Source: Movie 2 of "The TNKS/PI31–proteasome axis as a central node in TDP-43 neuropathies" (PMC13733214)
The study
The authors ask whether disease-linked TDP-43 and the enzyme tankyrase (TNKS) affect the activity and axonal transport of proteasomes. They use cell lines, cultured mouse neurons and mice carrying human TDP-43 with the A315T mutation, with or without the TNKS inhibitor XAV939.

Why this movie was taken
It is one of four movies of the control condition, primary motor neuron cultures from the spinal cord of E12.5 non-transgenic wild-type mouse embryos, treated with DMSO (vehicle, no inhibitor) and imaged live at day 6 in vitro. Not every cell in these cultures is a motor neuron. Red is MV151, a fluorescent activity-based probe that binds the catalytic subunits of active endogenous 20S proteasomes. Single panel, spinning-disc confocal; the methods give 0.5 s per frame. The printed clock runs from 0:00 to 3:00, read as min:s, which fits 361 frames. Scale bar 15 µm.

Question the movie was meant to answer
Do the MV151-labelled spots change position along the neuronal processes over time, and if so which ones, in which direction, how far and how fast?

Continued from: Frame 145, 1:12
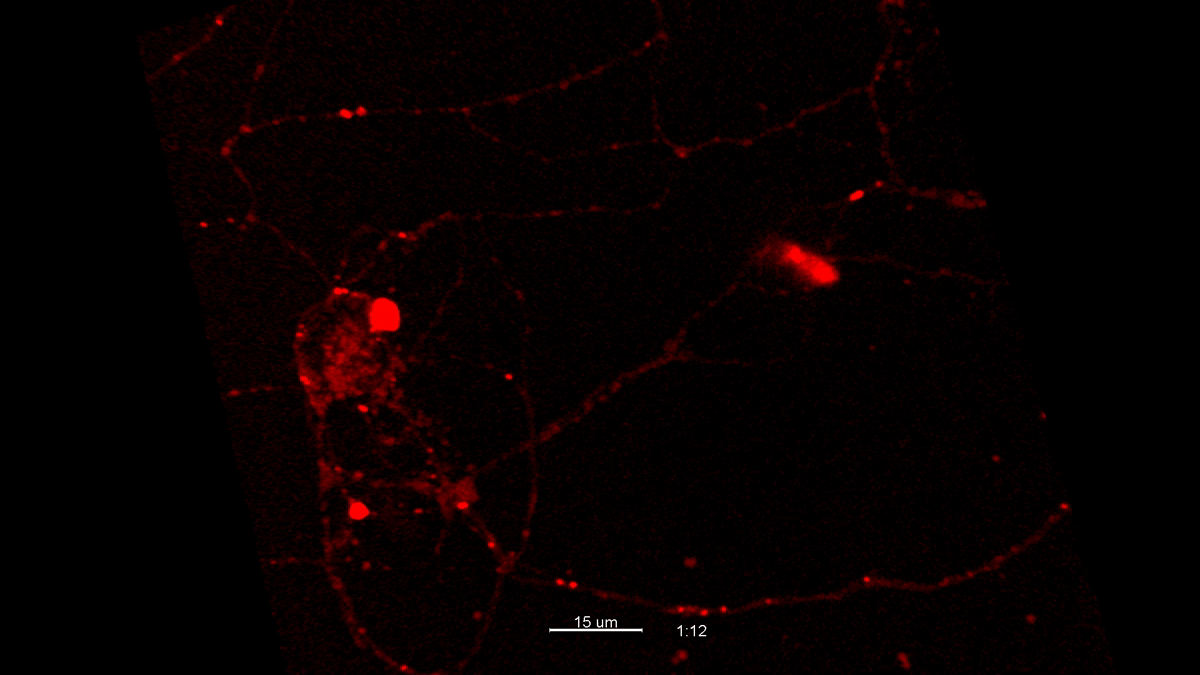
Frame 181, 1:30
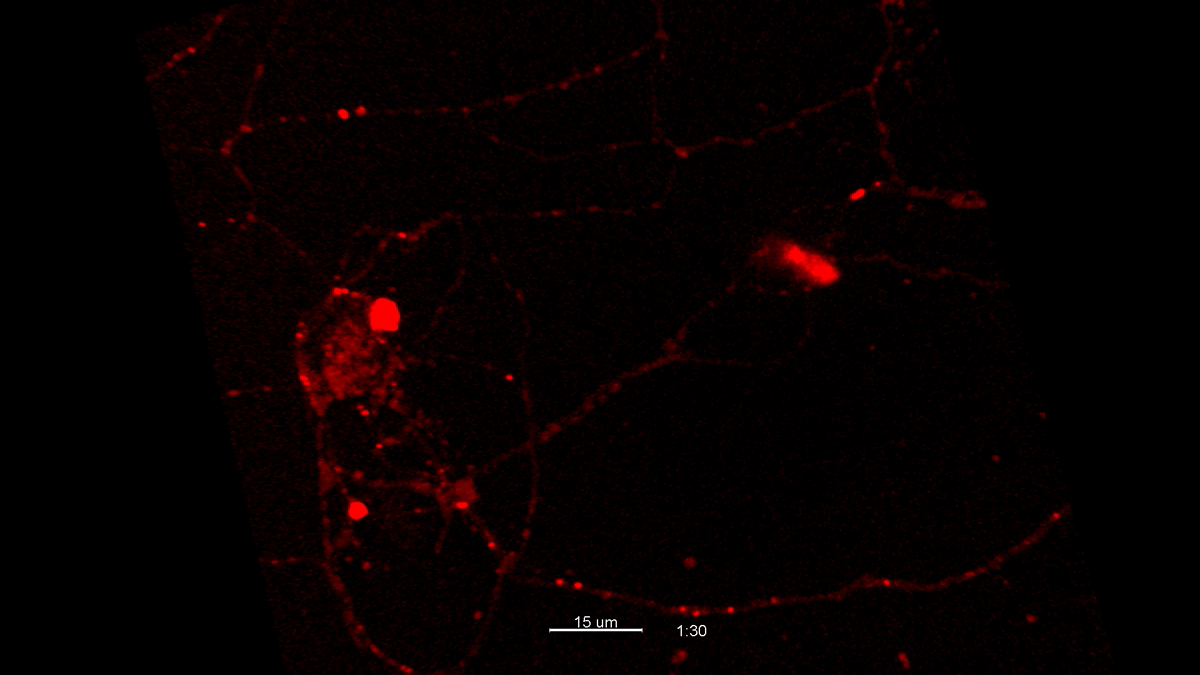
Labelled proteasome clusters below the soma now show outbound traffic. One spot separates from a parked punctum near the cell body and moves about 6.5 µm away from it. It averages 0.35-0.4 µm/s and backs up slightly around 1:22-1:24, while its partner holds still, so the process itself is not being dragged. By 1:30 a second spot is just emerging from the parked punctum, which acts as a stopping place rather than a permanent anchor.

On the long lower neurite, the coordinated advance breaks up. The farthest runner gains about 3 µm in two short bouts around a long wait, and the spots behind it barely advance. A faint spot emerges from the row near 1:15 and runs about 11 µm toward the junction at 0.8 µm/s, probably the one lost there earlier, so traffic is two-way. The bright spot at the field's edge also begins moving inward.

At the soma, a bright spot appears at about 1:20 on the far side of the saturated round body and creeps 1-2 µm away from it. It may be the rim punctum that vanished there, but the body hides the link. The bright upper-neurite cluster has stopped short of its fixed neighbour, and the cluster beside the soma stays parked.

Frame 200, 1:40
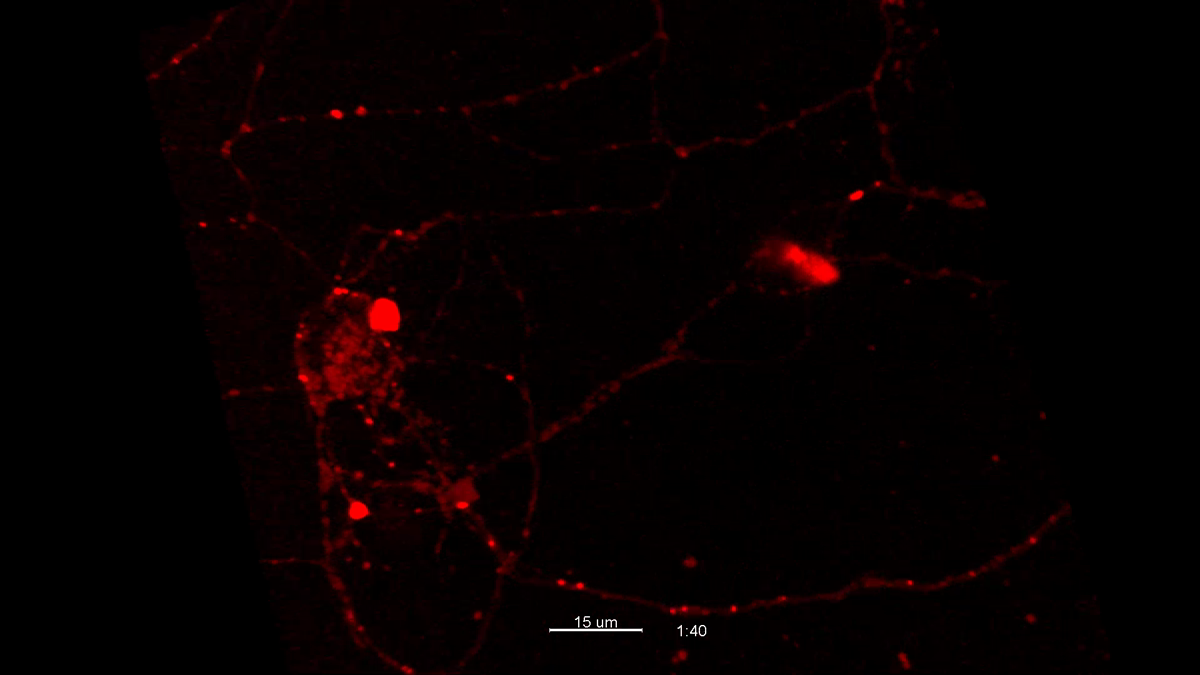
Bright proteasome clusters now travel both ways on the long lower neurite. The spot that began at the field's edge runs about 5.5 µm toward the junction, averaging 0.55 µm/s, while the farthest outbound runner gains about 4 µm away from it. Nearer the junction, another bright spot moves about 4 µm inward and passes one that stays fixed. The neurite keeps its shape and the pair near the junction stays put, so sliding or flexing does not explain this. Opposing motors on shared tracks fit, but two bundled neurites, or mixed microtubule polarity, would look the same. On the looping neurite below, a spot that left a parked cluster runs about 8 µm toward the soma's side, near 1 µm/s.

In the upper neurite, the bright cluster slowly backs away from its fixed neighbour by about 1 µm (0.1 µm/s). Such a creeping reversal could come from a switch in motor balance or recoil along a tether.

Below the soma, the outbound spot gains about 4 µm, fastest between 1:35 and 1:38. The second spot follows by nearly 2 µm, so clusters probably leave that stopping place one by one. The cluster beside the soma stays parked.

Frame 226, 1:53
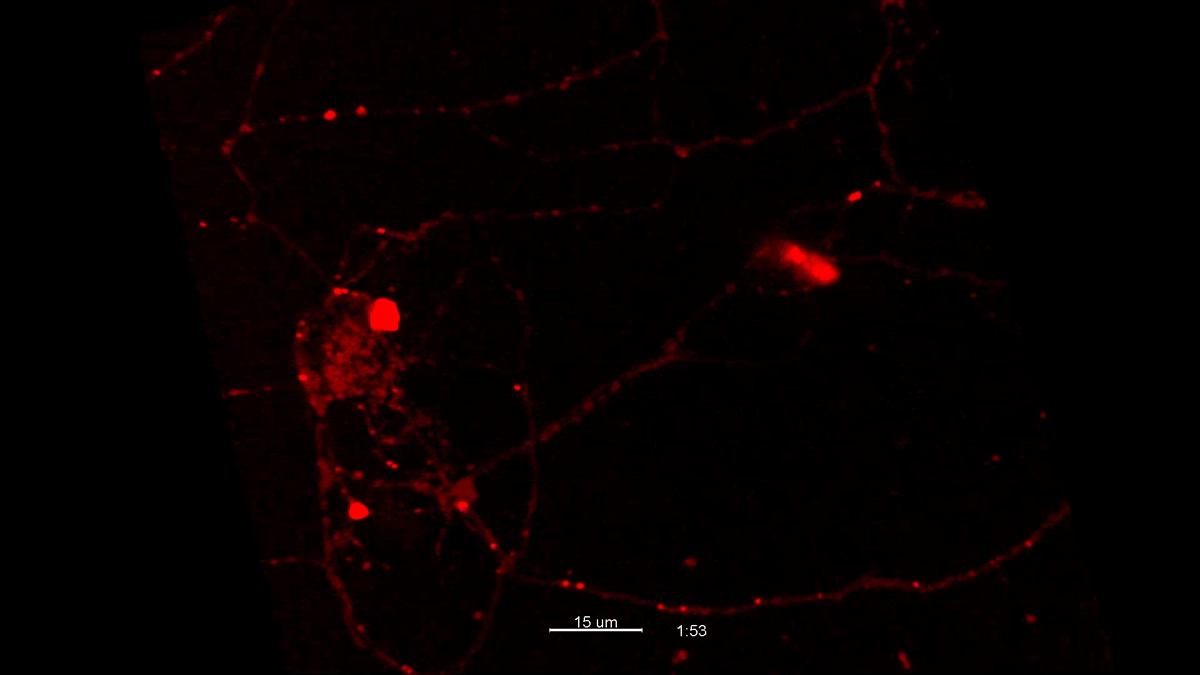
Labelled proteasome clusters leave stopping places in several processes, each at its own time. Below the soma, the second outbound spot speeds up, covering about 6 µm by 1:48 (roughly 0.7 µm/s). It catches the earlier outbound spot, leaving a close pair by 1:53, and a third, fainter spot follows them out, supporting one-by-one release. The long-parked cluster beside the soma moves about 2 µm outward, mainly between 1:42 and 1:46, then stops at the curved neurite. Above the soma, the bright neighbour of the first inward punctum creeps nearly 3 µm toward the cell body at 0.2 µm/s, so inward traffic on the bent process was not a single event.

On the long lower neurite, one spot runs about 6 µm outward at a steady 0.45 µm/s, a second waits, then gains 4 µm the same way after about 1:44, while another shifts about 2 µm back; the spot from the field's edge nearly halts. On the looping neurite, the fast spot covers another 12 µm toward the soma's side at about 1 µm/s.

The bright upper-neurite cluster backs up another 1 µm at about 0.09 µm/s, so slow motor pulling now seems likelier than brief recoil.

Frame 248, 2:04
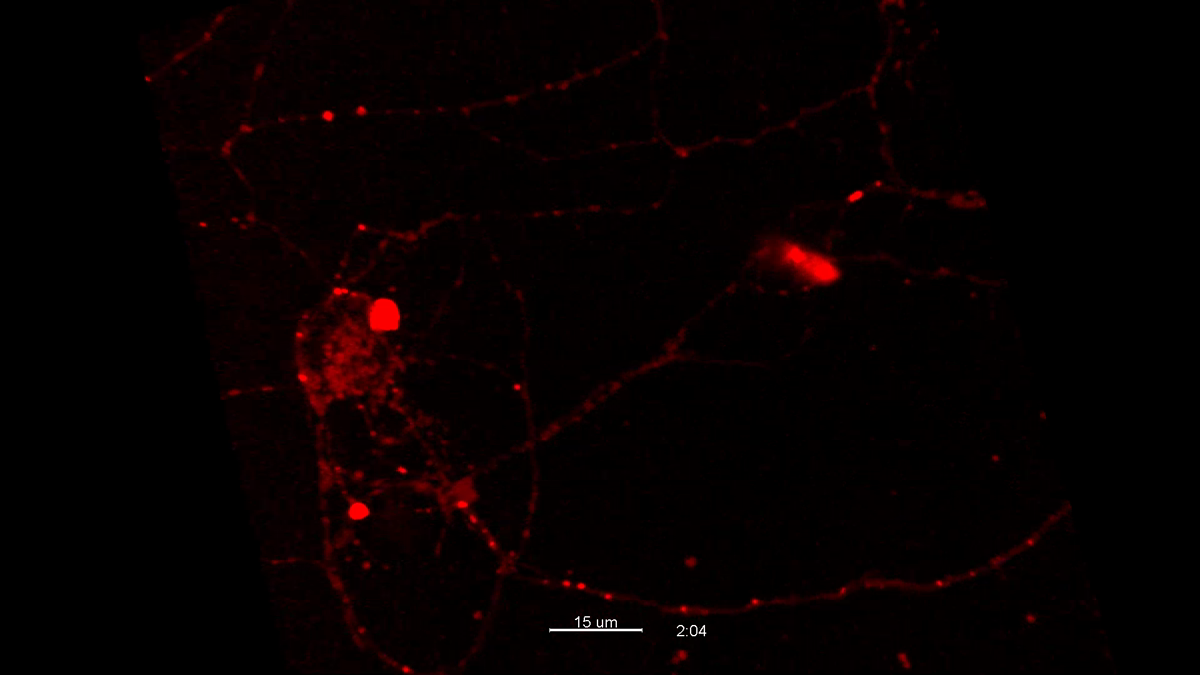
Labelled proteasome clusters now make a clear long run toward the lower junction, strengthening the case for two-way traffic on the long neurite. One spot travels about 9 µm back, starting near 0.4 µm/s and reaching 1.2 µm/s after 1:58, and halts short of or is still approaching the static pair. Farther out, two spots move about 4 µm the opposite way, one steadily at 0.35 µm/s and the other mostly after 1:58. Dynein and kinesin activity on shared tracks would explain this, although bundled neurites remain possible.

At the triangular hub below the soma, the parked bright punctum elongates around 1:56, and by 2:04 a row of spots lines the short segment beyond it, as if this depot is also releasing clusters successively.

Above the soma, the second inward spot keeps creeping, gaining about 3 µm at 0.3 µm/s. Below it, the close outbound pair becomes one spot that drifts 1.8 µm outward. The upper-neurite cluster's retreat nearly ends, and the cluster beside the soma stays parked.

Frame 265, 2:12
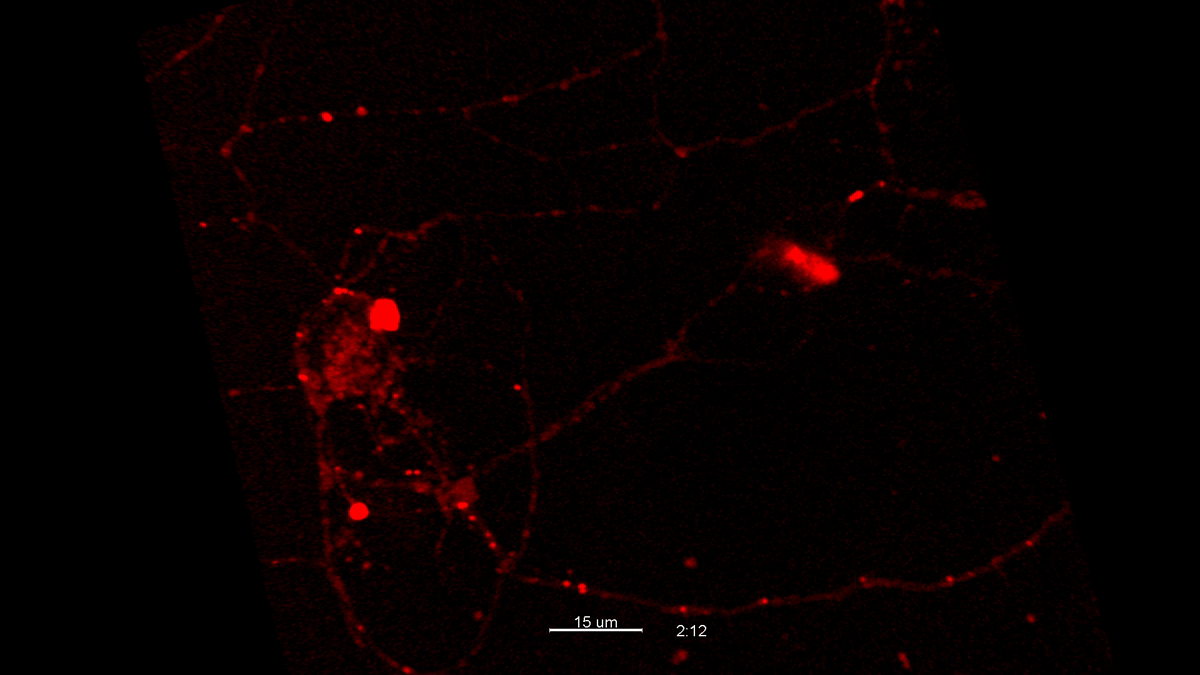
Active proteasome clusters keep moving both ways on the long lower neurite, and the inbound one now reaches the static pair near the junction. It was therefore still travelling at 2:04: it covers about 4 µm more, slowing from roughly 0.7 to 0.4 µm/s, and ends right beside the outer member of the pair, which does not move. A shared stopping place, where tethers or track changes make motors pause, would fit, although contact does not show fusion. Farther out, one spot runs nearly 4 µm away from the junction, and two others creep about 1.6 µm the same way, again consistent with opposing motors.

Below the soma, the merged outbound spot resolves into two by about 2:08. The leading one advances about 2.3 µm and the trailing one about 1 µm, so they were probably neighbouring carriers rather than a fused cargo.

The hub's row of spots rearranges slightly, without clear departure past the junction. The upper-neurite cluster and the one beside the soma stay parked.

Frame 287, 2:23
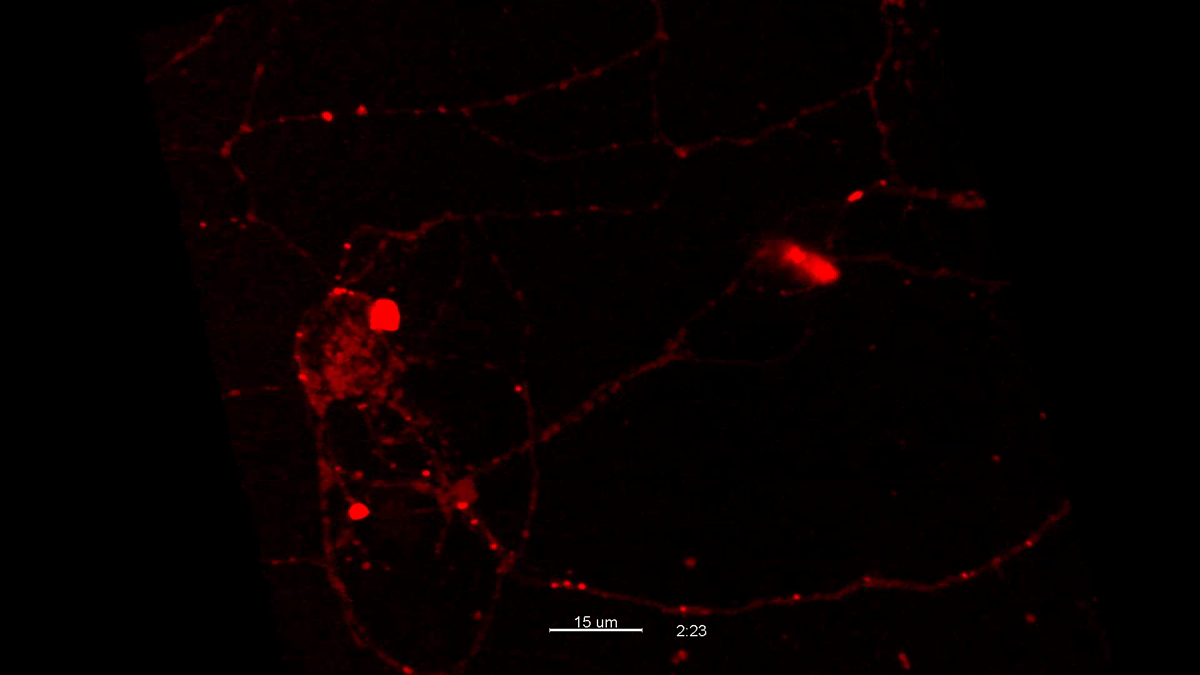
Labelled proteasome clusters again catch up with and pass each other rather than stopping for good at shared sites. On the long lower neurite, the inbound spot did not end its run at the static pair: it slides past the outer member by about 2:14, blends with the inner one around 2:18, and by 2:23 a spot has emerged on the junction side, mostly in a final burst near 1 µm/s. Either it passed both, or it took the inner one's place as that one left; both make the site a temporary stop. Farther out, one spot runs about 5 µm the opposite way at a fairly steady 0.45 µm/s, and another gains 2.4 µm.

In the upper neurite, a small spot moves from far out toward the bright cluster, covering more than 9 µm at about 0.9 µm/s and passing fixed puncta, so this neurite also carries fast traffic against the bright cluster's original direction.

Below the soma, the trailing outbound spot advances about 2.7 µm and the leader 1.4 µm, so they merge optically again, as expected if separate carriers pause independently.

Above the soma, the creeping inward spot rounds the bend and covers 3 µm at 0.27 µm/s. The upper-neurite cluster and the one beside the soma stay parked.

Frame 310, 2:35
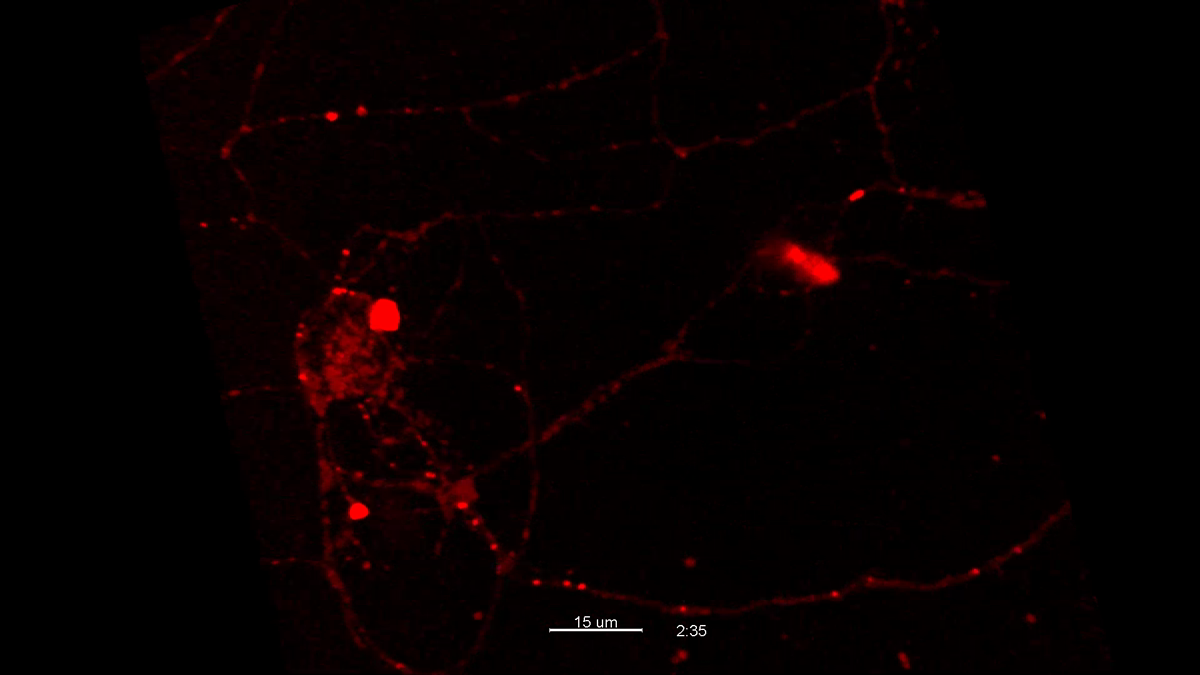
Labelled proteasome clusters keep running in both directions on the long lower neurite, each on its own schedule. The spot that emerged on the junction side of the static pair continues at once, gaining about 3.4 µm toward the junction by 2:27 at roughly 0.85 µm/s, and then almost stops. It follows a strand beside the one the early outbound cluster took, so at least two strands, probably bundled neurites, meet near the junction. Both pair positions stay occupied and fixed, so the process is not sliding. Farther out, an opposite-moving spot covers about 6 µm, falling from roughly 0.75 to 0.3 µm/s after 2:29. These runs are too directed for diffusion, so motors that engage and release independently remain likely.

In the upper neurite, the small inbound spot gains about 5.5 µm more with a pause near 2:25-2:28, while the bright cluster creeps forward again by about 0.7 µm, so its halt was probably a pause, not firm anchoring.

Below the soma, another spot steps about 4.5 µm toward the hub, pausing around 2:25-2:31. Nearer the cell body, a parked punctum resolves into two late on, another release. Above the soma, the inward spot slows to about 0.1 µm/s; the cluster beside the soma stays parked.

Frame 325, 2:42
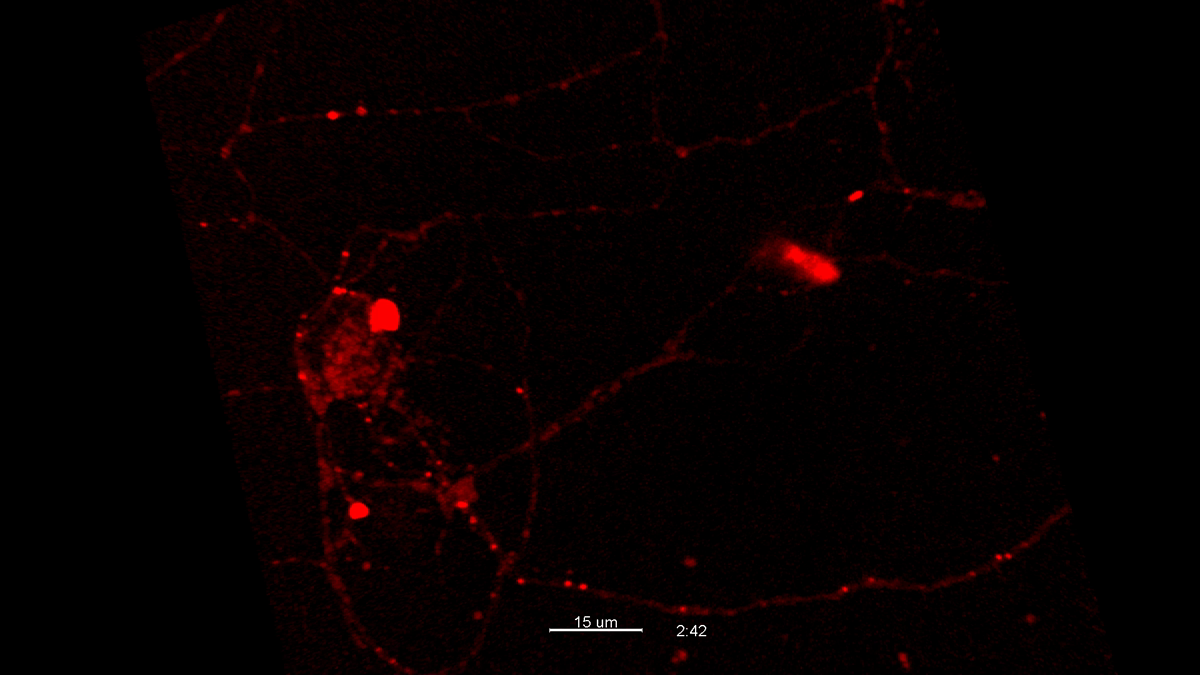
Labelled proteasome clusters again move in short, unsynchronised runs, and opposing cargo now converges toward the field-edge stretch of the long lower neurite. One spot advances about 4 µm away from the junction while another returns about 1.8 µm, leaving them less than 2 µm apart. Neighbouring spots moving in opposite directions argue against sliding of the neurite. Dynein and kinesin on shared tracks remain likely, though bundled neurites are still possible.

The spot on the junction side of the static pair creeps at first, then moves at about 0.4 µm/s, gaining 2.4 µm overall toward the junction. The pair stays fixed. In the upper neurite, the small inbound spot gains about 2.5 µm more toward the bright clusters.

Below the soma, a spot moves about 4 µm toward the hub at roughly 0.6 µm/s. An elongated punctum just ahead also releases a cluster hubward while part of it stays, consistent with one-by-one departure, although crossing processes make identities uncertain.

The bright upper-neurite cluster, the inward spot above the soma and the cluster beside it barely move, so their motors are probably disengaged or balanced by tethers.

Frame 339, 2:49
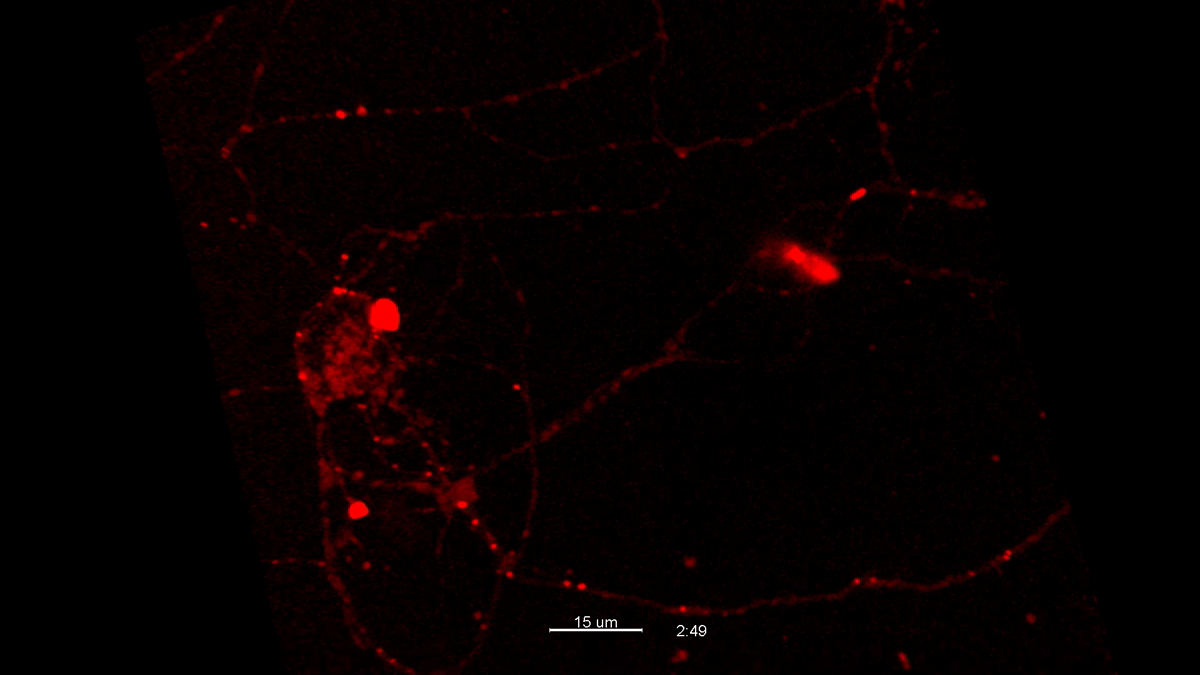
Labelled proteasome clusters keep closing on stationary ones and branch points, while a long-paused cargo restarts. In the upper neurite, the bright cluster moves about 1.3 µm toward its fixed neighbour, mostly before 2:46, then slows and still stops short. Its motor linkage was probably paused rather than lost.

On the long lower neurite, the spot that emerged from the static pair covers about 2 µm more at roughly 0.3 µm/s and comes within about 2 µm of the junction, while the pair barely shifts; whether it will enter another branch is not shown. In the opposite direction, another spot gains about 2.4 µm toward a fixed punctum. The two converging spots join optically by about 2:45 and stay together, which could mean tethering or parked neighbours, not necessarily fusion.

Below the soma, a small spot moves about 3.5 µm away from the cell body at 0.5 µm/s. The inward spot above the soma and the cluster beside it shift less than 1 µm, too little to call runs.

